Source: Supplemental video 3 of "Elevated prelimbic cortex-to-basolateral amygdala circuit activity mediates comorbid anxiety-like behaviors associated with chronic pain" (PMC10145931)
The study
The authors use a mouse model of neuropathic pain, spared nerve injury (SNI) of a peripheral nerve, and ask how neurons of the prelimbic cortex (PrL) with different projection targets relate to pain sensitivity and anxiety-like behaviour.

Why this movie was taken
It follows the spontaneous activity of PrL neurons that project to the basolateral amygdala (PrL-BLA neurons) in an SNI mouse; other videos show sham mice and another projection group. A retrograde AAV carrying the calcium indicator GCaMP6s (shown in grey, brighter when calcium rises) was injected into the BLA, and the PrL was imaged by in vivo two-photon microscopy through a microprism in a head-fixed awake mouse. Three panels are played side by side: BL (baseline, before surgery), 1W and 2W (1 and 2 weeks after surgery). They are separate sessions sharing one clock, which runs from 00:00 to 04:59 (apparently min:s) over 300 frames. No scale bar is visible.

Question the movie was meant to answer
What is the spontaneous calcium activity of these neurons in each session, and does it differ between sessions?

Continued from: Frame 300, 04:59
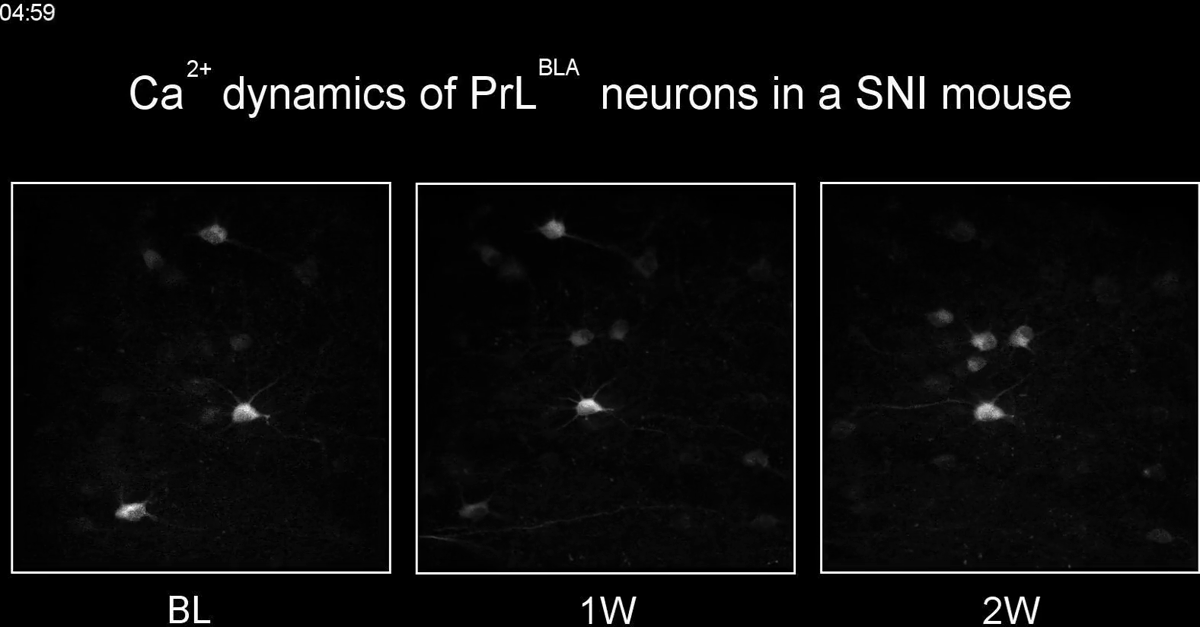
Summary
Prelimbic neurons that project to the amygdala carry prefrontal signals into threat and pain circuits. Here GCaMP6s reports their spontaneous firing through calcium entry, mostly in bouts that differ from cell to cell.

At baseline, the central, upper and lower neurons keep signal throughout with repeated modest transients, such as the upper neuron more than doubling by 03:08 and the central one doubling by 03:16. The central cell's deep dip near 02:32 probably came from tissue movement.

At 1 week, the central neuron holds a high signal for long stretches, including at 01:03, with its soma often at the display limit. Its fade around 03:10 coincides with new somata entering the plane, so it is only partly evidence of reduced firing. The lower edge neuron bursts with its dendrites at 00:48, 03:09 and 03:34, the last clearing within about 3 s.

At 2 weeks, the central neuron fires repeated strong bouts that light up a wide dendritic arbor, at 01:59, 02:28, 03:10, 03:44, 04:12, 04:46 and 04:51 among others, separated by dimmer periods such as 04:05 and 04:42. Backpropagating spikes probably carry calcium into those dendrites. The topmost neuron fires at the start and at 00:50, 01:08 and 01:25, then stays dim from about 01:40.

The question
The movie answers this partly. Spontaneous activity is present in every session, is mostly unsynchronized, and appears to differ between them: smaller transients at baseline, prolonged signal plus some bursts at 1 week, and the largest repeated transients at 2 weeks. The clearest evidence is the central neuron at 2 weeks, comparing 04:05 with 04:10 and 04:42 with 04:46–04:51, while the somata above it stay sharp. Counting rises above twice resting signal in every cell-sized spot gives about 0.8, 0.8 and 1.2 per minute at baseline, 1 week and 2 weeks here, against 0.7, 0.6 and 0.6 in the companion sham mouse.

This suggests increased activity by 2 weeks, at least in some cells, and less clearly at 1 week. It does not establish a population-wide rise or that injury is the cause: there is one mouse per group, some spots are processes rather than somata, edge cells pass through focus, expression may change, and the clipped signal at 1 week could hide bursts. Other work mostly reports reduced prelimbic activity in chronic pain (PMC7325111), so any increase may be specific to this projection.

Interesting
1. The central neuron's bursts at 2 weeks reach more dendrite than its baseline events, although its arbor also brightens with the soma at baseline. For the same change in somatic signal, dendrites at middle distance change about twice as much at 2 weeks. In other cortex, signals coupled from soma to distal dendrite were linked to high-frequency firing or strong dendritic input (PMC6974354). More dendrite in the plane could also contribute. Confidence is moderate for the spread, low for the cause. Volumetric dendritic imaging and slice recordings from SNI and sham mice could test this.

2. Two small cells on either side of the central neuron tend to rise and fall with it, both at 1 and 2 weeks (correlation of second-to-second changes about 0.4), and the one in view at baseline does so too, while most other somata do not. A stable group sharing an input is possible; so is residual movement affecting cells at the same depth and scan position. Confidence is low to moderate. Faster volumetric imaging with a calcium-independent marker would separate these.

3. At 2 weeks the topmost neuron and upper edge cell become dim while the central one keeps bursting. Injury might affect subsets of this projection in opposite ways, but another upper cell emerges later in that region, so slow tilt is possible. Confidence is low. Cell-by-cell tracking across depth and sham controls would help.

